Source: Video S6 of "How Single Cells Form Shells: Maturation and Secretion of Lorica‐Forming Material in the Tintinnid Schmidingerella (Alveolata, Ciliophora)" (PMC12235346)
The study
The authors use electron microscopy and live light microscopy on a monoclonal culture (strain SPMC 176) of the marine planktonic ciliate Schmidingerella. Each cell lives in a transparent shell, the lorica. At division the posterior product (opisthe) keeps the parental lorica and the anterior product (proter) leaves without one. They study the intracellular lorica-forming material and its use.

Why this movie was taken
To follow a proter that can swim freely, because disturbed cells behave abnormally. Unlabelled live cell, no treatment; stereo microscope at up to 115x, dark-field illumination with an external LED, in a well with water about 1 cm deep at about 22 °C. Brightness is scattered light, not a marker. Single panel; the cell may drift in and out of focus. No clock or scale bar is visible in the frames supplied; frame interval unknown.

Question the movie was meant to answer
How does a proter swim after division, and do its shape, size or surroundings visibly change, and when?

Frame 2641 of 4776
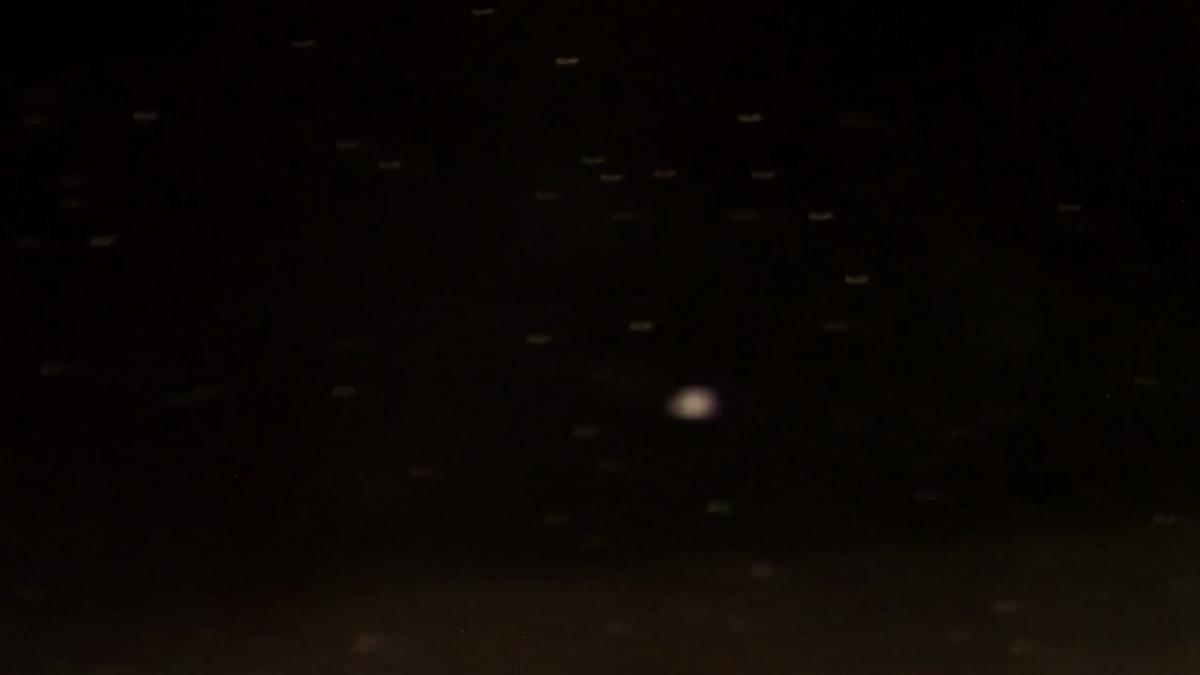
The subject is a proter of Schmidingerella, the anterior daughter that leaves division without the parental lorica. In tintinnids, a crown of membranelles around the anterior end beats to drive both swimming and feeding, and the lorica normally surrounds the cell, which is attached inside it by its posterior end. A proter has to build its own shell from lorica-forming material stored in the cytoplasm, releasing and shaping it around itself. The movie asks how an undisturbed proter swims while this is due, and whether its shape, size or surroundings change.

Here the cell, presumably the proter, is a single compact, slightly oval body that scatters light far more strongly than anything around it, as expected of dense cytoplasm packed with granules and food. No shell outline or shed material is visible around it, but a thin transparent lorica could go undetected at this magnification and focus, so its absence is not shown. The small specks, probably food algae or suspended particles, all smear alike, which points to shared motion from the camera, stage or water rather than individual swimming. That blur may also stretch the cell's outline. One frame cannot reveal its swimming path, its ciliary beat or its stage of lorica formation.

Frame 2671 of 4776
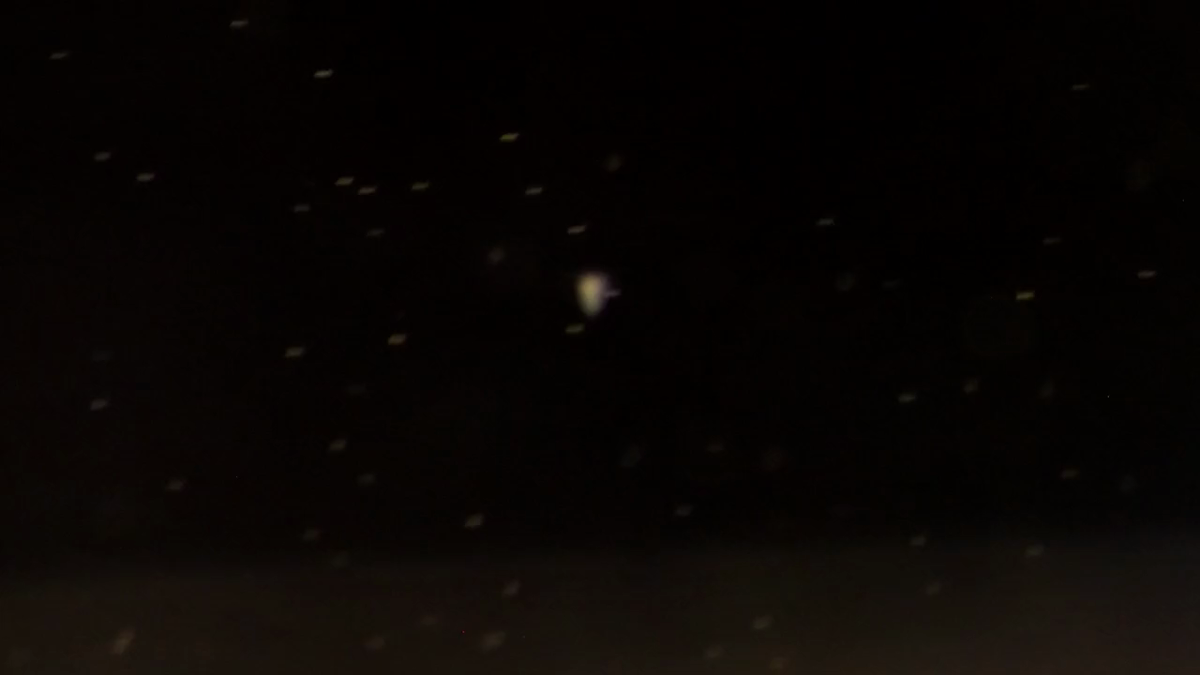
The proter is actively swimming and turning. It moves roughly four to five body lengths relative to the suspended specks, which keep their spacing while drifting together, so their motion comes from the camera or stage. Its heading curves through about 65 degrees, and its long axis swings round with it. The broad end leads and the narrow end trails, as expected if the anterior membranelle crown is pulling the cell forward, although no membranelles are resolved.

Midway the cell looks almost round, probably because it tilts partly along the line of sight, and its projected progress then slows a little. It reappears as a clear teardrop, so the rounding is better read as a change of view than as contraction or remodelling. The small spur now beside it is one of the background specks passing behind or in front, not secreted material. The taper persists where blur is slight, so the body's elongation is genuine. The rear outline stays too soft to show whether a lorica wall surrounds the cell.

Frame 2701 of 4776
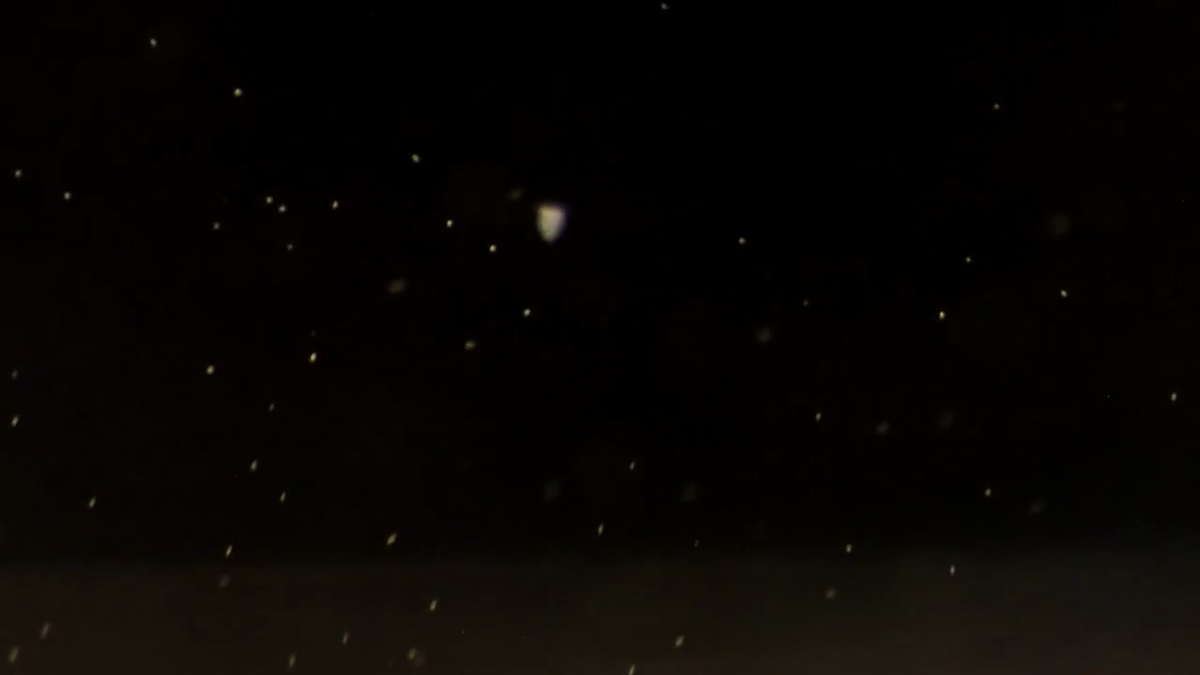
The proter stops making headway, reorients and then swims off again, so its swimming is a run, a near-halt while turning, and a new run. Measured against the specks, it first hardly moves while its broad end swings to one side. It then advances broad end first, straightens its course and covers about two and a half body lengths, with the quickest stretch at the end. A change in beat strength or coordination among the anterior membranelles probably steers it, although the cilia are unresolved and swimming in depth could also slow the projected path.

The broad end now looks squared off with a slight dip, as expected of the membranelle-bearing rim seen side-on. The taper persists and overall size is about the same, so the varying outline again fits changing view and focus. The speck that looked like a spur stays in place as the cell crosses it and leaves it behind, confirming that it is neither attached nor secreted. No lorica or released material is visible.

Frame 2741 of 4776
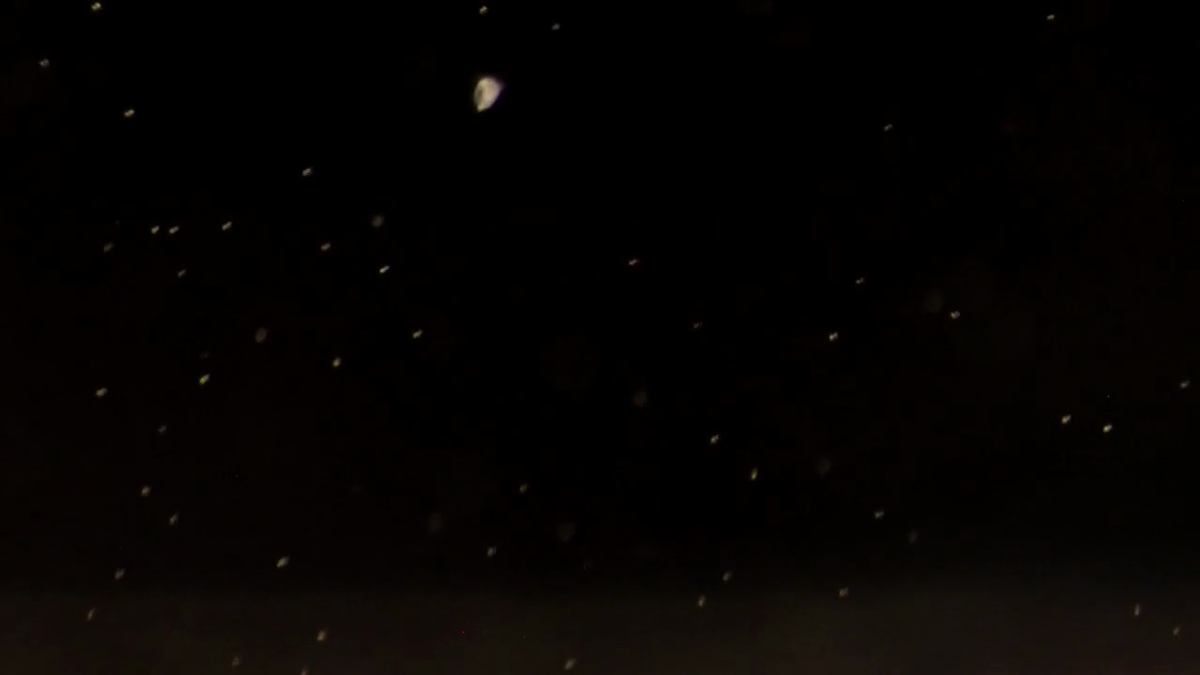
The proter now makes one long run, covering about five body lengths relative to the suspended specks, with one slower stretch on the way. Its course bends only gently, with the broad end still leading. This fits pull from the anterior membranelle crown with small steering changes, although speed in depth remains unknown.

As the cell comes into sharper focus, the squared front gives way to an oblique rim with a faint fringe at one corner, probably membranelles. The rear is now angular and sharply pointed, and a darker oval gap lies along one flank, closed on the outside by a thin bright line. Housed Schmidingerella in the same dark-field view look like this: the transparent lorica scatters as a bright, pointed outline, with a dark space between it and the tapering cell. The proter therefore probably already carries a new, short lorica that fits it closely. A surface hollow or vacuole remains possible, and the gap is much fainter than in a finished shell.

The overall size persists, so the rounder front at the end is best read as another viewing angle. No loose secreted material is discernible.

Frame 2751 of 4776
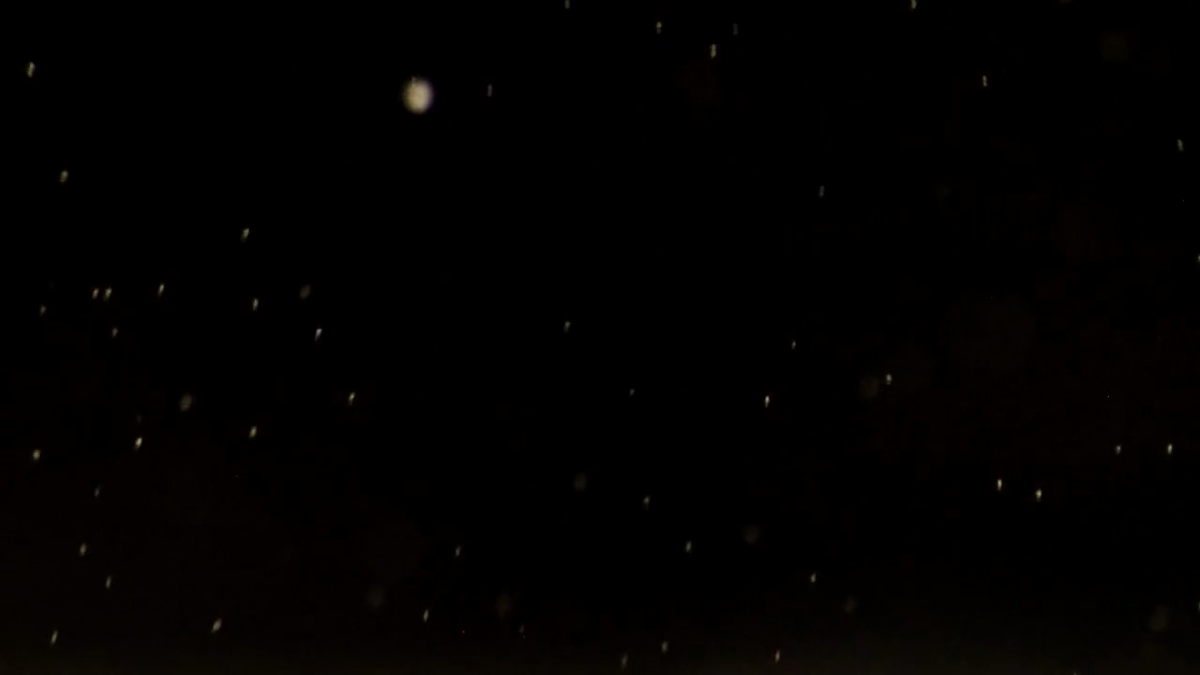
The proter continues its run but bends to the other side and tilts toward or away from the viewer, so its projected progress falls and it probably swims partly in depth. Relative to the suspended specks, it covers only about one body length, somewhat faster at first while the broad end is seen to lead. The slowing coincides with the rounding of the outline, so a weaker membranelle beat cannot be inferred.

The taper is still clear early on, then the cell turns into a nearly round, soft-edged body. Its width stays close to earlier values, which fits an oblique to end-on view plus loss of focus better than contraction into a sphere. The dark gap along the flank also disappears. A space between cell and new lorica would be hidden in this view, so its loss gives no sign of discharge or of a shell being shed. The tiny point now at the front rim is a background speck that the proter has reached.

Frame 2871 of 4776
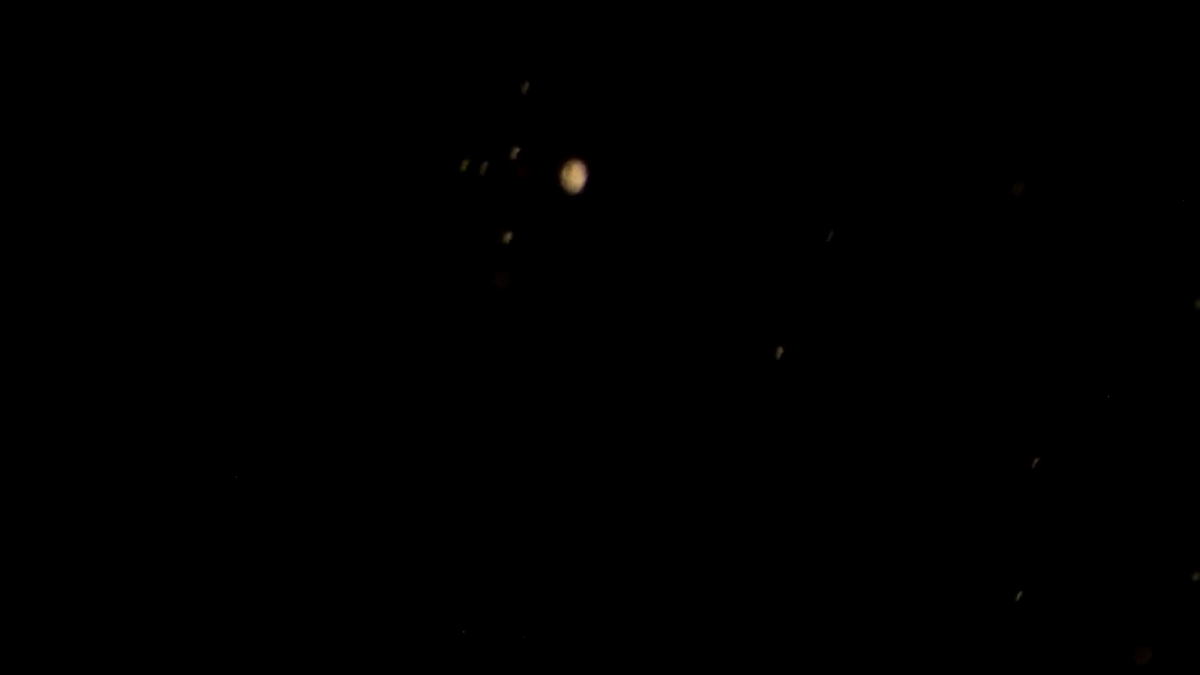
The proter swims through the depth of the water as well as across it. It covers roughly eight to nine body lengths relative to the original specks while looking nearly round and soft, so it is seen obliquely or end-on, and the specks blur as the observer apparently refocuses to keep up with it. Whether it swims up or down cannot be told.

The film then fades to black and a new shot begins, so the cell's dimming is an edit and says nothing about discharged contents. How much time passes across the cut is unknown, and the two shots cannot be joined into one path.

In the new shot the proter appears as a small, sharp disc that covers only about one body length, then widens into an oval. This fits a cell pointing along the line of sight and tilting back. A darker mark inside the disc could be the hollow peristomial field seen end-on, but no membranelles are resolved. End-on views hide the rear outline, so they cannot show whether the new lorica is there.

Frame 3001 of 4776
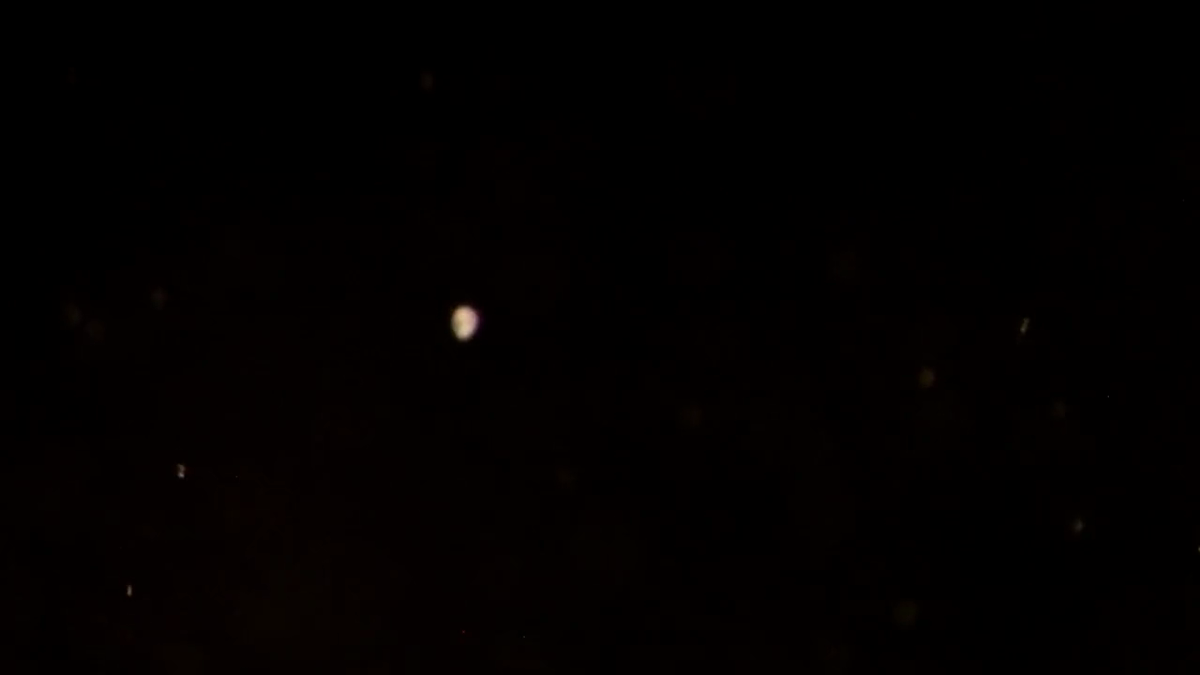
The proter swims across the field in one long run and then turns into the depth of the water. It first comes side-on, broad end leading and pointed end trailing, and covers about nine body lengths relative to the few specks that can be followed, along a gently curving path. It then turns abruptly, rounds up in view and makes only about three more lengths of slow projected progress. The disc it becomes is about as wide as the earlier teardrop, which supports an end-on view rather than contraction into a ball.

The side view gives a clear posterior: bright edge lines converge on a fine, slightly bent point, with a darker space just inside them. The housed cells of this genus show the same pointed, bright-edged rear in dark field, so the point is probably the tip of a new lorica rather than a naked stalk. The dark spot in the later disc may be the peristomial hollow.

The film fades out once more, and the oval seen at the end belongs to another shot, so its new position and whiter look say nothing about the cell.

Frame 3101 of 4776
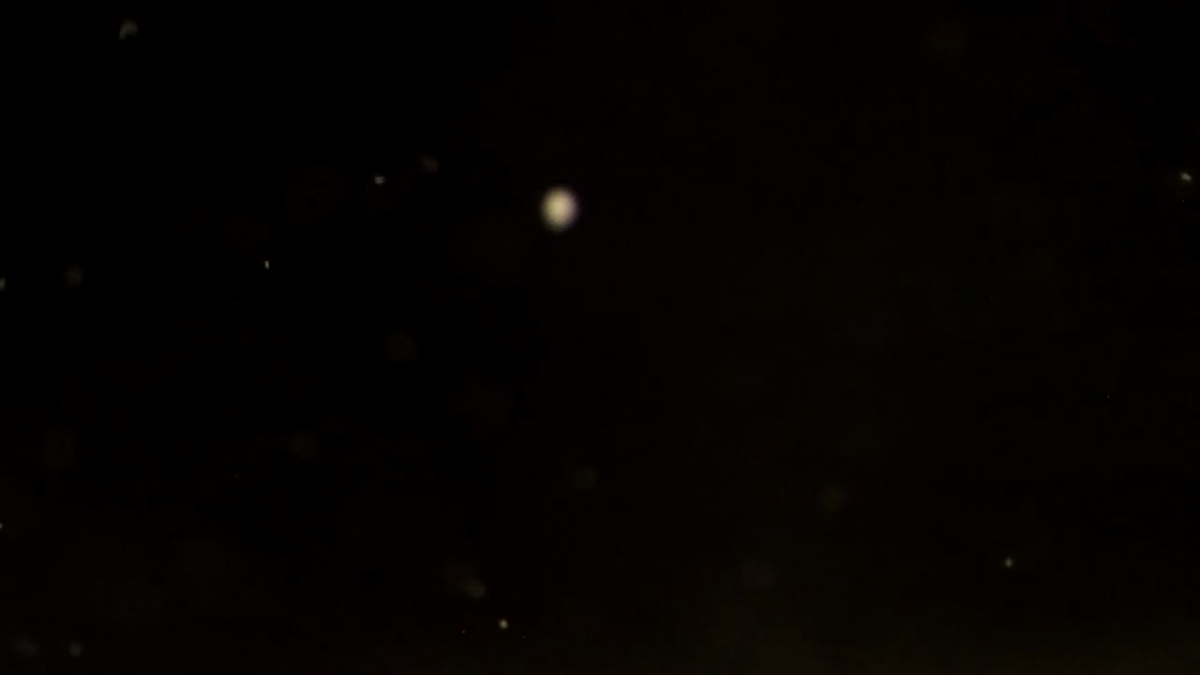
The proter turns back on its course: it advances one way, almost stops while its body swings round, then sets off in nearly the opposite direction. Against the suspended specks it first covers two to three body lengths while nearly round, seen end-on or obliquely. Once side-on, it covers about three more lengths, then less than half a length during the turn and just over one afterward. The narrow end points backward before the turn and lies on the opposite side after it, so the whole cell apparently rotated rather than backing up. This fits the earlier run, turn and run, with the anterior membranelles probably steering.

While side-on, the rear carries a bright edge line with a darker space inside it, again as expected of a new lorica standing slightly off the cell, although focus is too soft to be sure. At the end the cell looks larger and soft-edged while several specks stay sharp, so it has probably left their focal plane, and growth need not be invoked. No loose shed material is discernible.

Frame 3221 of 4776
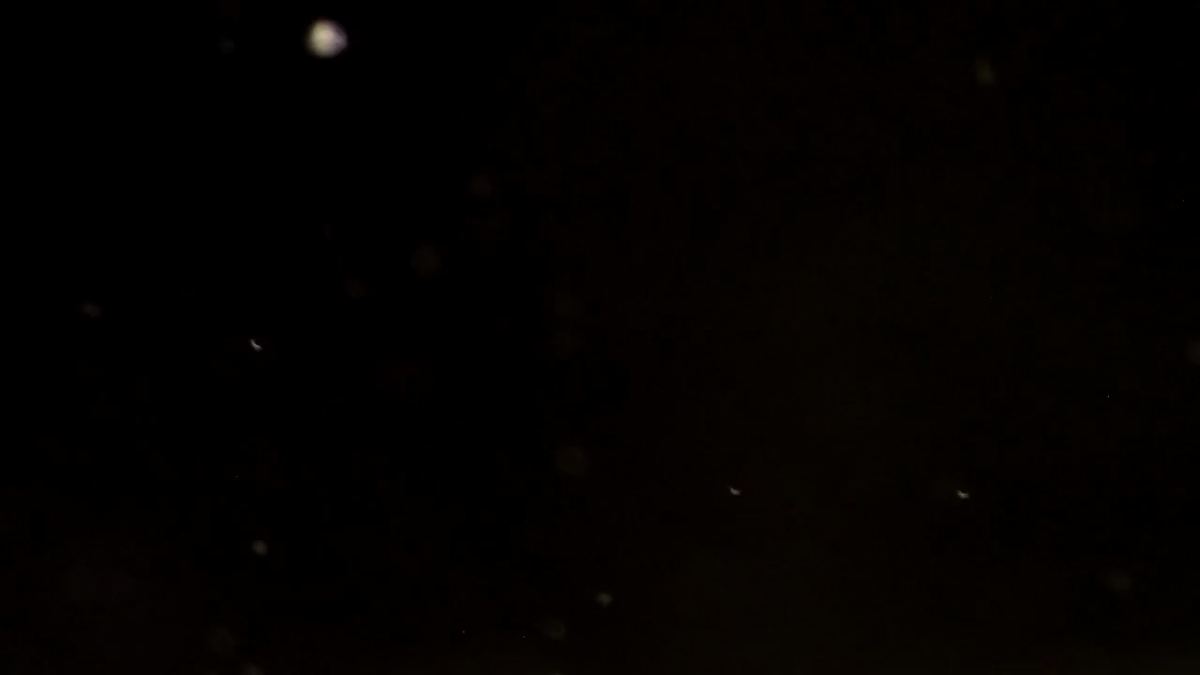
The proter turns sharply again, this time partly through the depth of the water. While it looks round, it covers only about two body lengths across the field. It sharpens into a small disc, as expected with its axis near the line of sight, and then appears side-on with its broad end facing a new way and its pointed end trailing. A fast run follows, about eleven body lengths relative to the specks and at least a right angle away from the slow drift before it. The run soon settles at about one and a half lengths every eight video frames, so the membranelle crown is probably pulling steadily.

The side view shows a fringe projecting from the broad rim, the best sign yet of the membranelle crown. Behind it, a thin bright line runs along the flank to the sharp rear point and encloses a darker strip beside the cell. This is how a lorica looks in dark field, so a new, short shell around the cell is the likeliest reading, with a surface hollow as the alternative.

The later rounding and softening fit tilt, defocus and motion blur.

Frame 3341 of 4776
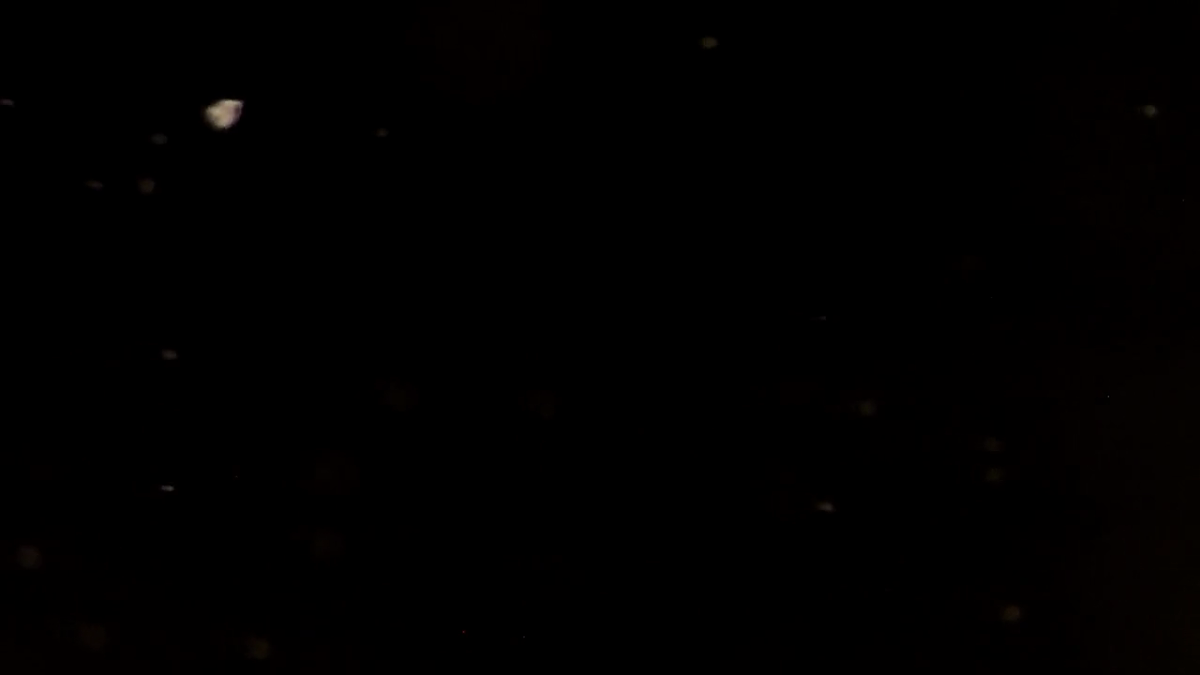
The proter makes another sharp turn, then swims away on a faster run. Relative to the suspended specks, it first covers about six body lengths along a bending path, broad end ahead. It then makes only about one length of progress while swinging through more than a right angle. The pointed end stays opposite the direction of travel before and after, so the cell rotates to steer instead of reversing its beat to back up. About two lengths of progress follow, then over eight in the remaining, faster stretch, at about one and a half lengths every eight video frames, the same top pace as in the previous run. This fits the recurrent turn-and-run pattern, probably steered by the membranelles.

During the fast run the outline looks longer and slimmer, with bright margins around a darker middle, then shows as a shorter oval again. Motion blur along the path explains the extra length, and the bright margins meeting at a sharp rear point fit the walls of a new lorica seen side-on. No progressive lengthening of that outline is shown, and no loose material is discernible.

